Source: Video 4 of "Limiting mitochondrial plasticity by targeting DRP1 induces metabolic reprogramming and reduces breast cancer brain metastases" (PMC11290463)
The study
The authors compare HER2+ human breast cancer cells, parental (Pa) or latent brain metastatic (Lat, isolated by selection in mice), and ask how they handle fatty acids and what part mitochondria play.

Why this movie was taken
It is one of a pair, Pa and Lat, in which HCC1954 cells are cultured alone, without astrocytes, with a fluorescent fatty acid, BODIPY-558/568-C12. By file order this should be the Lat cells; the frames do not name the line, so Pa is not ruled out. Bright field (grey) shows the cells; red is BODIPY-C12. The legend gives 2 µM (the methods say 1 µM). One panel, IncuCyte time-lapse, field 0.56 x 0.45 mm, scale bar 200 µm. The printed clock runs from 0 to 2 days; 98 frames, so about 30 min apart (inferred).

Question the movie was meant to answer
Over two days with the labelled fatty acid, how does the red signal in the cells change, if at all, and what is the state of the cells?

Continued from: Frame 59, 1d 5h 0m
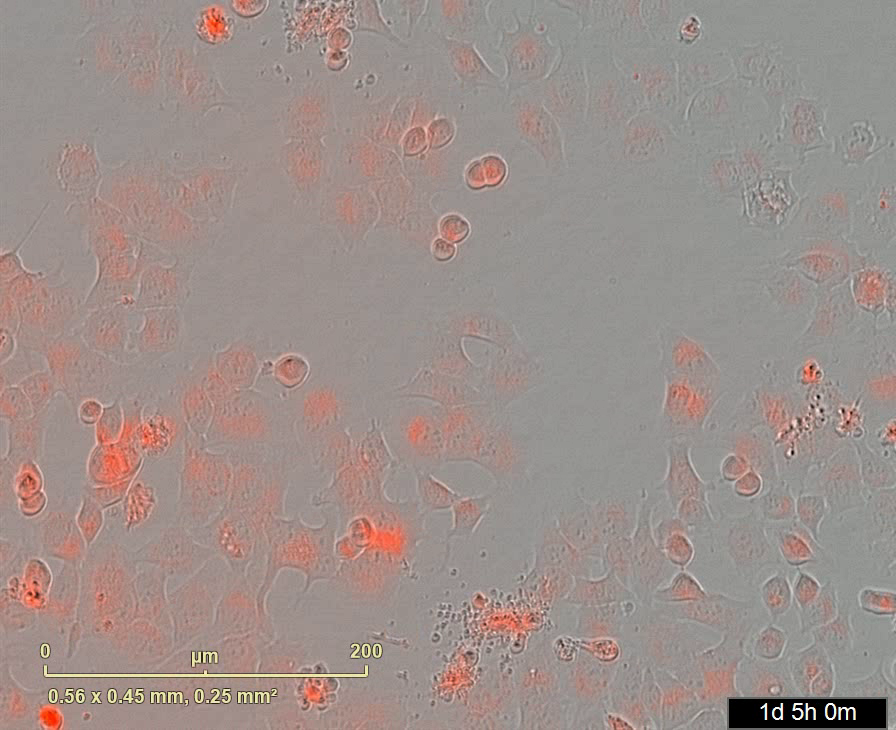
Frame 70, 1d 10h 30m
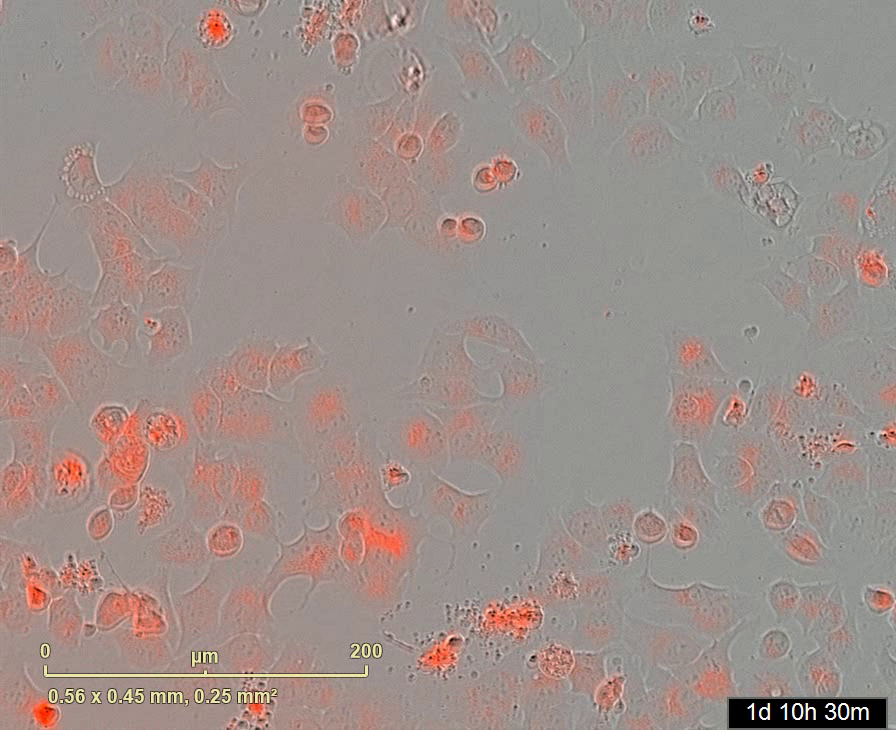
Division still renews the culture, but the fate of daughters now varies more than the ability to cleave. The tethered sphere above the left-central island cleaves by 6:00, and its daughters rejoin the island within about two and a half hours. The far-left pair flattens too, so both bodies were viable. Of the three central pairs, the quickly formed one has a daughter spreading, another stays round, and the third turns rough and more strongly labelled by 10:30, probably failing. Just left of them a flat cell rounds by 7:30 and at 10:30 pinches into two unequal lobes, an uneven cleavage or a large bleb. At the lower left, a sphere divides by 8:30 and both small daughters break into blebs by 10:00, while a large labelled sphere beside them becomes two angular cells, as expected from division.

Attached cells keep their perinuclear BODIPY-C12 with little further gain. A cell with coarse labelled granules rounds up by 10:00, so such stores probably do not block mitotic entry. A cell of the left-central island blebs and dies by 6:00. The right-edge labelled cell shrinks and roughens, making death likelier than mitosis. The new bright body at the left drifted in from above, so it is not sudden uptake.

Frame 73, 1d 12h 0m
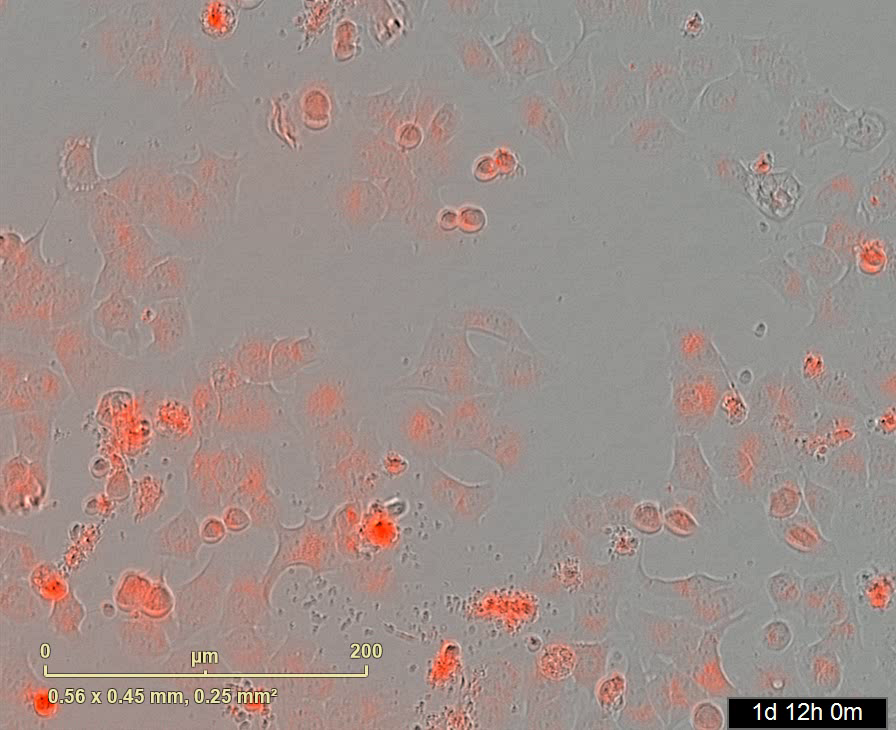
Death, more than division, reshapes the culture in this interval. The lower-central cell, strongly labelled yet spread since the first day, rounds and blebs by 11:00, then condenses to a compact bright ball as dark fragments collect nearby. Intense BODIPY-C12 was thus compatible with many hours of attachment, but not lasting health. Overloaded lipid stores could be toxic, or lipid could accumulate because the cell was already failing; timing alone cannot separate them. Its brighter core probably reflects compaction.

In the left-hand cluster, an oval labelled cell and a smaller one below break into blebs, beside the granular corpse left from the first day. At the lower right edge, a rounded labelled cell erupts into blebs by 12:00. The right-edge cell higher up stays compact but whole, so its death is not yet shown.

Division continues: the granule-bearing sphere in the lower-left island cleaves by 11:00, so labelled stores do not block mitosis, though its daughters remain round. Left of the central pairs, the two unequal lobes draw back together and nearly share one outline by 12:00, as expected if cytokinesis fails; a retracting bleb would look similar. The lower-left angular pair re-rounds, showing incomplete re-adhesion after division. Most attached cells keep their modest label.

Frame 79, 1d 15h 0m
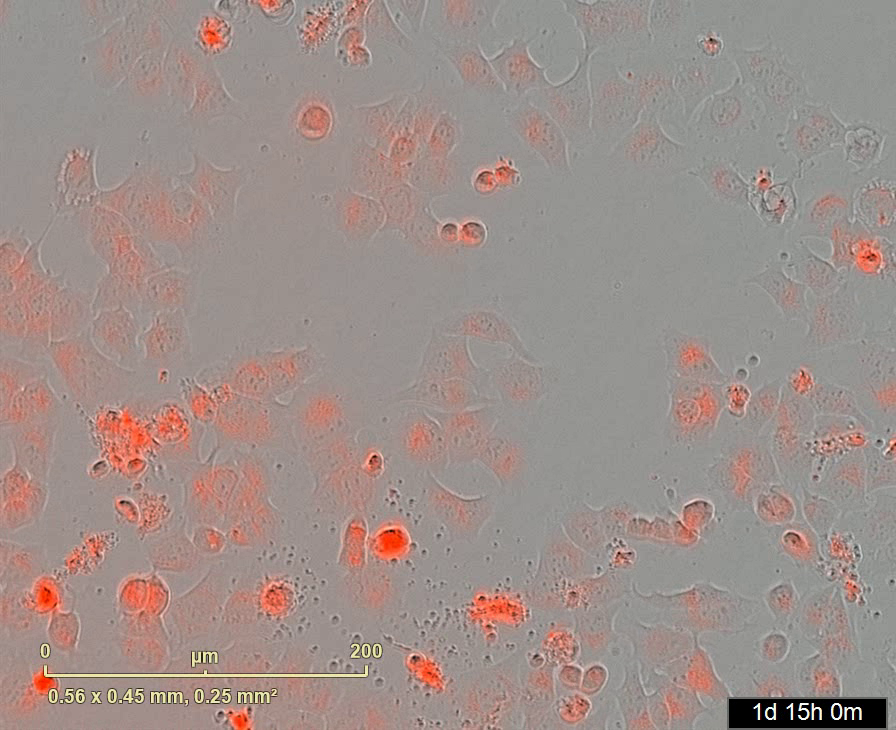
Loss of adhesion in label-rich cells and normal division go on side by side, with no clear change in the modest perinuclear BODIPY-C12 of most attached cells. The granular, spread cell beside the strongly labelled lower-central cell holds its shape until 14:00, blebs along its margin by 14:30, then pulls free into a small ball with a beaded rim. Apoptotic actomyosin contraction is likely, and compaction would brighten its existing lipid label.

The strongly labelled cell, by contrast, becomes smooth by 12:30 and stays intact, so the last note's implied death is less certain; dying, detached or mitotic states remain possible.

Along the lower edge, a flat cell rounds by 12:30, shows a midline band that is probably a metaphase plate, and yields a pair by about 14:00. The daughters between the left cluster and the lower-left pair mostly flatten, so their re-adhesion was only delayed. That lower-left pair instead packs into one outline with internal clefts, perhaps incomplete abscission or tight contact. Two central pairs remain round, and the cell to their left, whose lobes had drawn together, is a single sphere by 15:00, probably after failed cytokinesis.

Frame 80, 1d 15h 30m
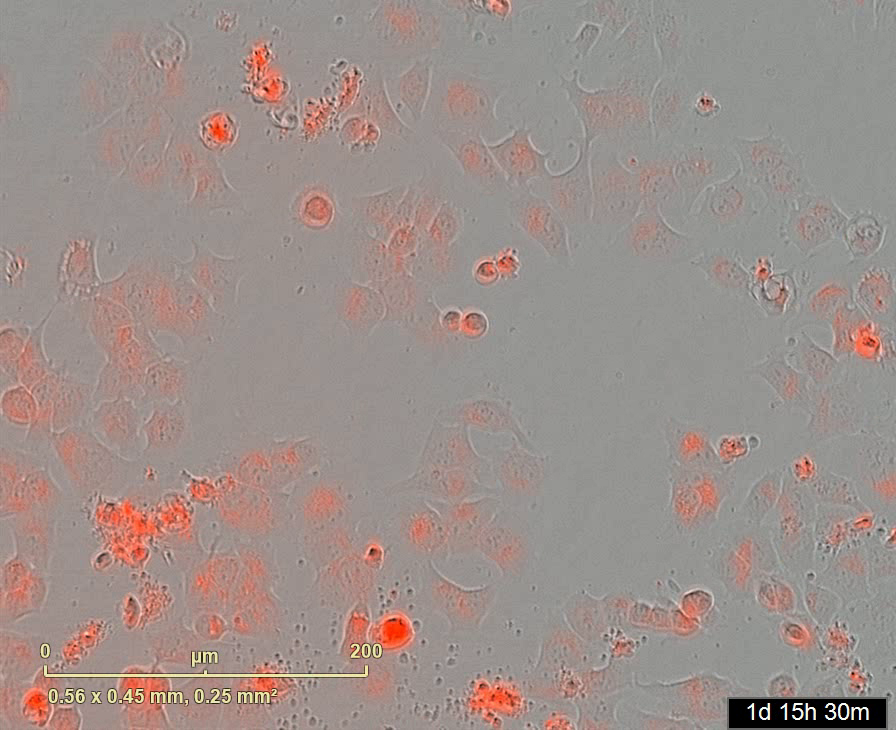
Most attached cells keep the same modest perinuclear BODIPY-C12 over this half hour, while a few cells change adhesion or shape. In the left-edge island, a flat cell becomes a smooth labelled sphere, probably entering mitosis; its apparent gain in signal fits increased thickness rather than faster uptake.

Beside the two well-labelled cells right of centre, a lumpy labelled body that was already shrunken hours ago moves several micrometres or more and comes to lie against a clear vesicle. Such travel without spreading means it is an unanchored corpse, not a newly dying cell. Above the left-hand labelled cluster, a rough labelled cell stays compact with a dark protrusion, also consistent with blebbing.

The intensely labelled lower-central cell remains smooth and intact, with no cleavage or fragmentation to settle its fate. The two labelled bodies pressed against its side stay packed together as one column, without clear re-spreading. The two round central pairs persist, so their re-adhesion is still stalled. The field has shifted, so labelled debris at the top and the loss of cells below are not new biology.

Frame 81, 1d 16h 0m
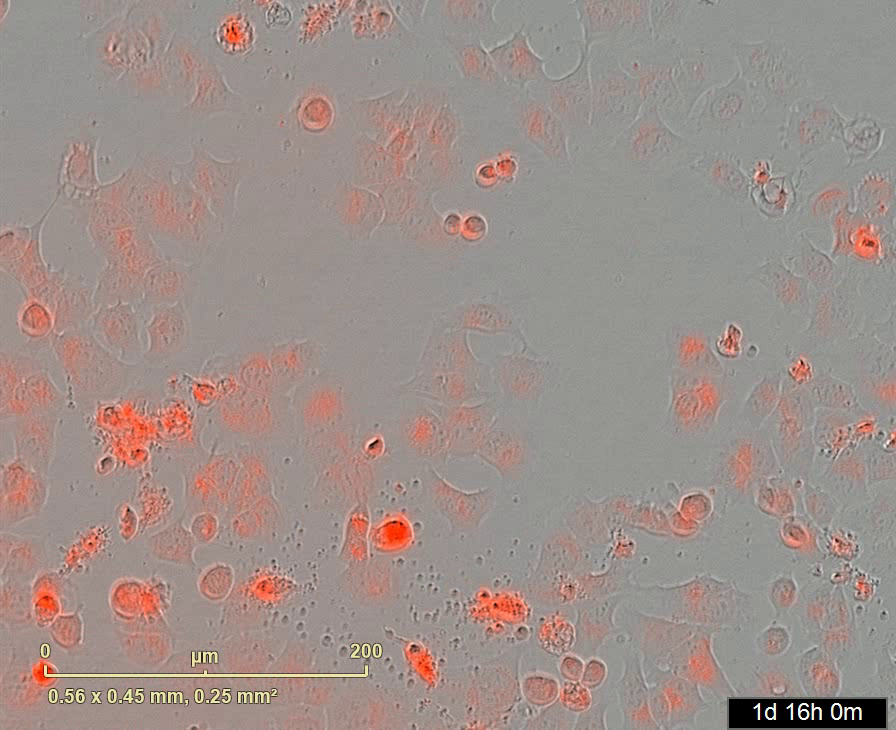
Most attached cells hold the same modest perinuclear BODIPY-C12 over this half hour, while rounded cells continue toward different fates. The rough, labelled cell above the left-hand cluster now carries a dark beaded fringe around a bright core, supporting apoptotic blebbing. In the upper-left island, a weakly labelled cell keeps the rim of clear vesicles it has carried for hours and stays attached, so this is a lasting state, perhaps vacuolation or stable blebbing, not retraction or mitotic entry.

In one of the slow central pairs, the rough daughter I had thought was failing now has a smoother outline, making that death less certain; both pairs still fail to spread. The left-edge sphere stays round without cleaving, compatible with ongoing mitosis. The lumpy corpse right of centre drifts on beside its clear vesicle.

The intensely labelled lower-central cell remains intact and unresolved. The field has shifted again, so the rounded cluster and labelled debris along the bottom are newly exposed.

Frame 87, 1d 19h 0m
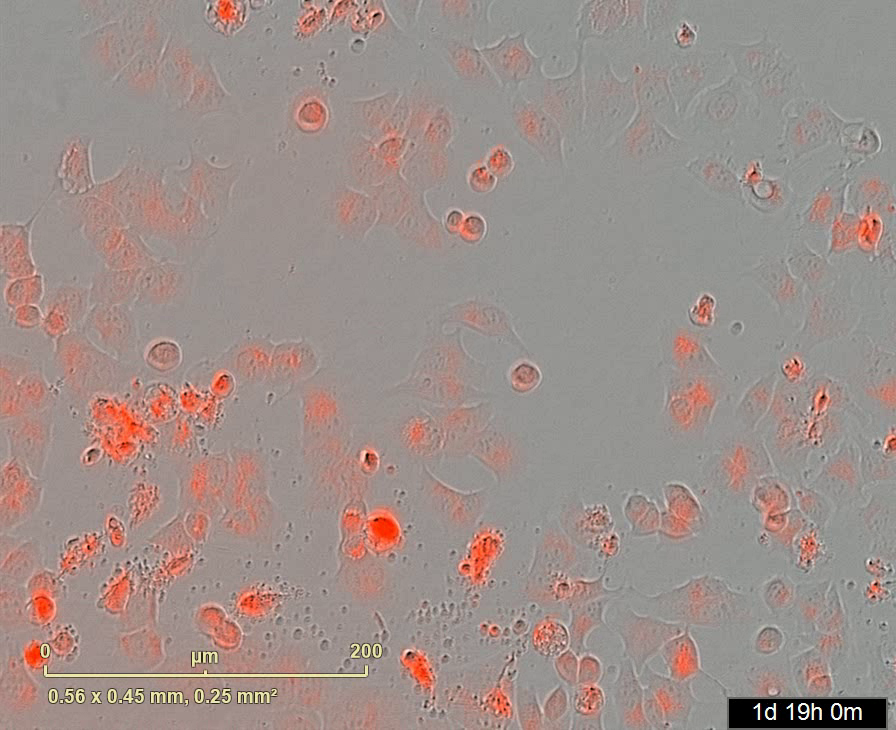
Division and apoptosis continue in parallel, with no clear change in the modest perinuclear BODIPY-C12 of most attached cells. The left-edge sphere cleaves by 18:00 and its daughters begin settling within an hour, confirming mitosis. Two flat cells also round up, one at the centre by 17:00 and one above the left-hand cluster by about 18:00, but neither has cleaved.

The lower-left sphere shows a midline band at 16:30, probably a metaphase plate, then has three lobes at 17:30 and two by 19:00. A tripolar or incomplete cytokinesis is possible; a large, transient bleb is an alternative. The adjacent pair packed into one outline erupts into blebs by 16:30, so both probably die.

The column beside the intensely labelled cell again shows two labelled lobes. Two touching bodies have lain there since early on the second day, so their outlines have only separated slightly and no new division is needed. The intensely labelled cell stays intact. The vesicle-rimmed upper-left cell remains attached and flat.

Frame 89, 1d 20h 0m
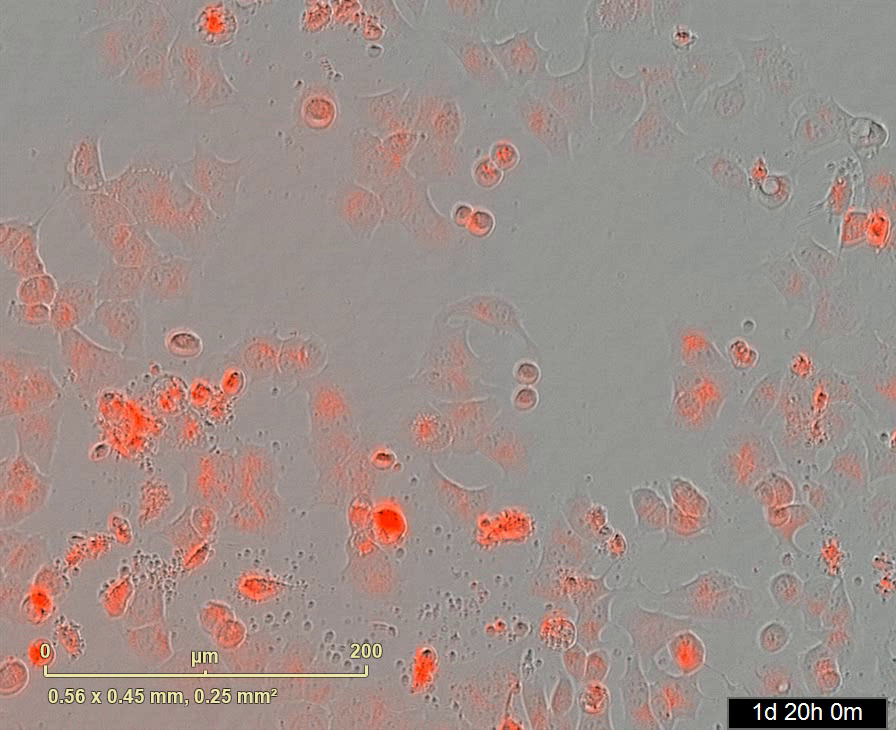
Mitosis proceeds on schedule in some cells while others lose adhesion, and most attached cells hold the same modest perinuclear BODIPY-C12. The central cell that rounded by 17:00 is oval at 19:30 and two separate spheres by 20:00, so it took about three hours from rounding to cleavage, with elongation and furrowing in the last hour. The sphere above the left-hand cluster also becomes oval, with a dark midline, perhaps nearing anaphase. A tapered, well-labelled cell at the lower right rounds up within its old footprint, probably entering mitosis; its denser signal fits thickening.

At the upper right, a labelled cell beside the bright right-edge pair contracts and gains a beaded fringe by 20:00, probably apoptotic blebbing. The labelled blebbed body right of the intensely labelled cell swings round within half an hour, so it is barely anchored.

The intensely labelled cell now shows a paler zone beside its label, perhaps stores segregating or early spreading; its fate stays open. Both central pairs remain round.

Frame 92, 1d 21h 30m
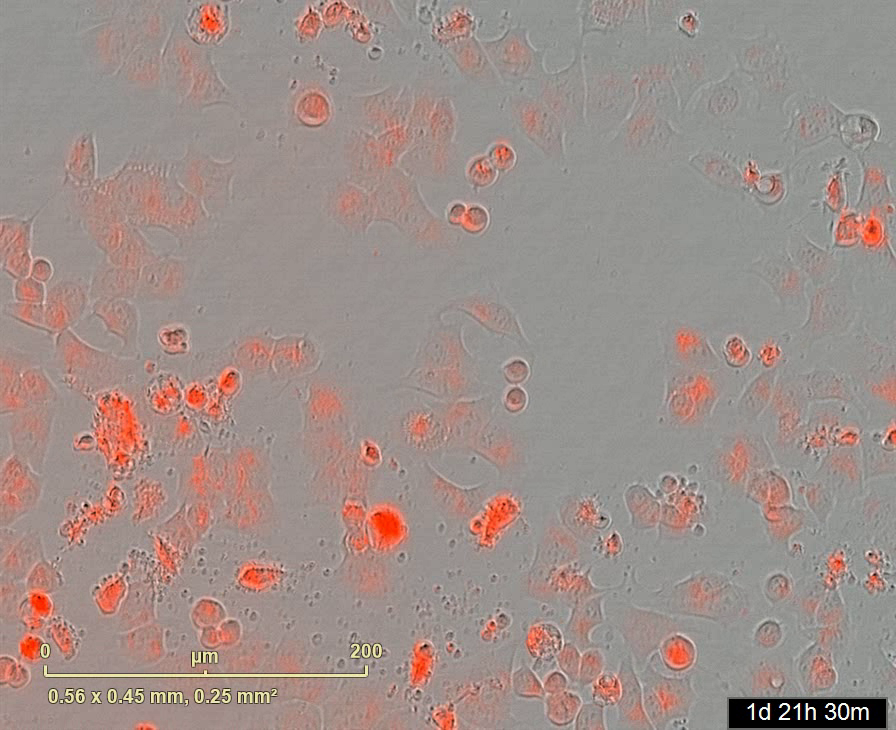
Cells that round up are again reaching different fates, and most attached cells hold the same modest perinuclear BODIPY-C12. Above the left-hand cluster, the oval cell I thought was nearing anaphase keeps its dark midline at 20:30, then becomes irregular and unevenly lobed by 21:30. Cleavage with heavy blebbing is possible, but so is failed mitosis or early apoptosis. The lower-left two-lobed body shows three rounded lobes from 21:00, which strengthens tripolar division over a transient bleb, though overlap could have hidden one lobe.

Death is clearer at the lower right: a member of a labelled, adhering group is intact at 20:30, then erupts into large round blebs by 21:00, probably through apoptotic actomyosin contraction. A sphere seen near the top at 20:30 also blebs. The tapered, well-labelled lower-right cell completes rounding, consistent with mitotic entry, but has not cleaved.

The new central daughters and slow central pairs remain round, and the intensely labelled cell stays intact and unresolved.

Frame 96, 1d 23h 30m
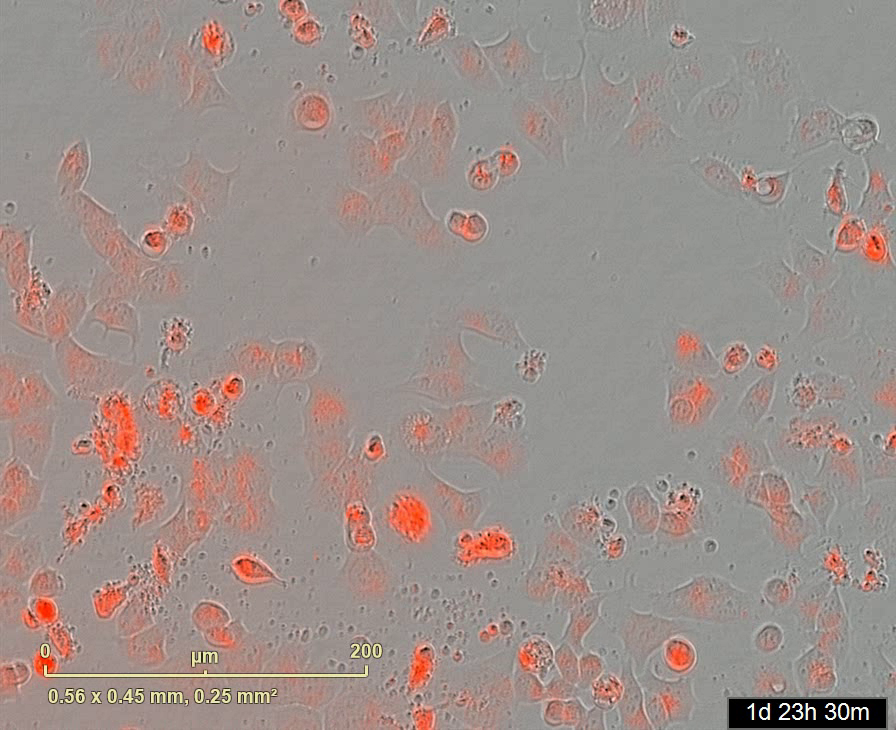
Apoptosis now claims cells that had divided, including weakly labelled ones, so heavy BODIPY-C12 loading is not required for death here. The new central daughters are intact until 23:00, the upper one even tapering as if starting to spread. Both then break into blebbed clusters within half an hour, and such synchrony suggests a shared inherited defect or stress. The rounded left-edge daughters also give way to a blebbed cluster by 23:00, so their earlier settling did not last. Above the left-hand cluster, the lobed cell erupts into blebs by 23:00, favouring failed mitosis over cleavage. In the upper-left island, a flat neighbour of the vesicle-rimmed cell gains a beaded margin, retracts at 22:30 and leaves two compact labelled bodies, probably dying; the vesicle-rimmed cell itself stays attached.

The intensely labelled cell loses its smooth dome at 22:00 and becomes broader, with streaked label, as it moves away from its neighbours. That could be flattening and re-spreading, but membrane failure with loosened attachment remains possible. The lower-left three-lobed body again shows two lobes, weakening tripolar division. The round lower-right cell remains uncleaved, and most attached cells keep their modest label.

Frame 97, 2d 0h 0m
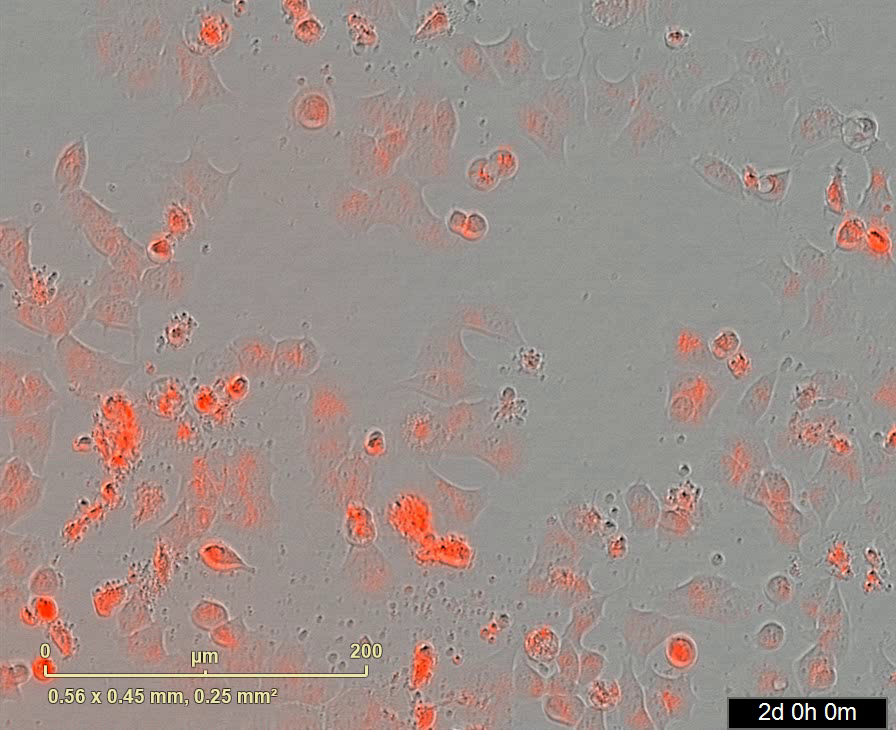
Late death and loss of adhesion continue, while most attached cells hold the perinuclear BODIPY-C12 they have built up. The intensely labelled lower-central cell turns rough, with a beaded margin, which weakens the re-spreading I suggested and favours degeneration. The blebbed labelled body swings against it, probably because it is barely anchored. The two bodies beside it shorten into one compact, lumpy mass, so neither looks healthy.

The central daughters that burst into blebs stay fragmented, one now bearing a large bleb. The left-edge blebbed cluster looks more labelled, which could reflect compaction or dye entering through leaky membranes. The tapered cell at lower left shifts by more than 20 µm, most of its own length and faster than expected of firmly attached epithelial cells, so weak anchorage is likely. The slow central pairs, the single sphere to their left and the lower-right sphere remain round.

Across two days, then, attached cells took up label at once and kept adding to it. The rise was steepest over the first thirty hours or so and slower afterwards, reaching about five times the six-hour level in two flat cells that could be followed. The strongest signal stayed in a minority, often compact or dying.

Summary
HER2+ HCC1954 cells took up BODIPY-C12 from the medium and went on accumulating it. At 0 h nearly all were flat, cohesive and barely labelled. Within the first hour most gained a faint granular perinuclear label, probably dye trapped in internal membranes or small lipid stores; in placental cells this tracer is rapidly esterified and stored in lipid droplets (PMC4849650). After little change to 6 h, label in cells that stayed flat climbed steadily until about 1d 6h and more slowly afterwards, so uptake outpaced loss for most of the movie. Spreading dominated until 6 h and mitotic rounding was common from 12 h. Division and death ran side by side from about 16 h, and many cells around 19–20 h cleaved and some daughters re-spread.

During the second day rounding more often ended in blebbing, stalled re-adhesion or death. Some fully spread cells also burst where they lay, as two large labelled neighbours did at 1d 1:30 and 1d 2h, and label-bearing fragments accumulated. By 2d many attached cells survived, yet the central open area remained unfilled, so division, death and detachment probably offset one another.

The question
Largely answered for this field. Red signal rises from almost none to a clear perinuclear label. Above local haze, the brighter part of the attached population roughly doubles between 6 h and 1d 6h, and two well-followed flat cells gain about five-fold between 6 h and 2d, mostly by 1d 6h. Because these cells stay flat, thickness does not explain it. These are uncalibrated display intensities, so the factors are approximate. Total signal grows further through bright, compact or fragmented cells, where thickness and leaky membranes could exaggerate uptake.

The culture is mixed: many cells are attached and some divide, but death is conspicuous by 1d 16h and 2d. The companion movie also shows label and labelled debris building up with death, but one field each, at different cell density and haze, cannot compare Pa with Lat. Nor can this movie separate storage from oxidation or attribute the death to the dye.

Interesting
1. A few cells hold far more label than neighbours. In a spread lower-central cell the patch roughly doubled between 19 h and 1d 2h and then held; the cell rounded at 1d 11h and looked degenerate at 2d. Excess lipid may be toxic, or failing cells may accumulate it; in other breast cancer cells lipid droplets protect from lipotoxic stress (PMC5996238). Weakly labelled daughters died too, so heavy label is not required. The association is likely, its direction unknown. Test with a viability dye and a neutral-lipid stain, with and without DGAT inhibitors.

2. Two central cells stayed round for seven to eight hours, cleaved, and their daughters were still round at 2d. A neighbour pinched unevenly at 1d 10:30, merged back into one sphere and stayed so, probably after failed cytokinesis. Another pair of daughters blebbed within the same half hour. In other cells prolonged mitosis triggers arrest or death of the progeny through 53BP1, USP28 and p53 (PMC4946878); whether that acts here is a guess. Track H2B-labelled sisters with a caspase reporter, with and without dye and illumination.

3. A round labelled body sits in or on a well-labelled cell right of centre at 19h 30m, and a similar outline appears at 2d. Entosis is possible, and mitotic rounding can drive it in adherent breast cancer cells (PMC5505699), but confidence is low because overlap looks alike. Test with confocal membrane imaging and ROCK inhibition.

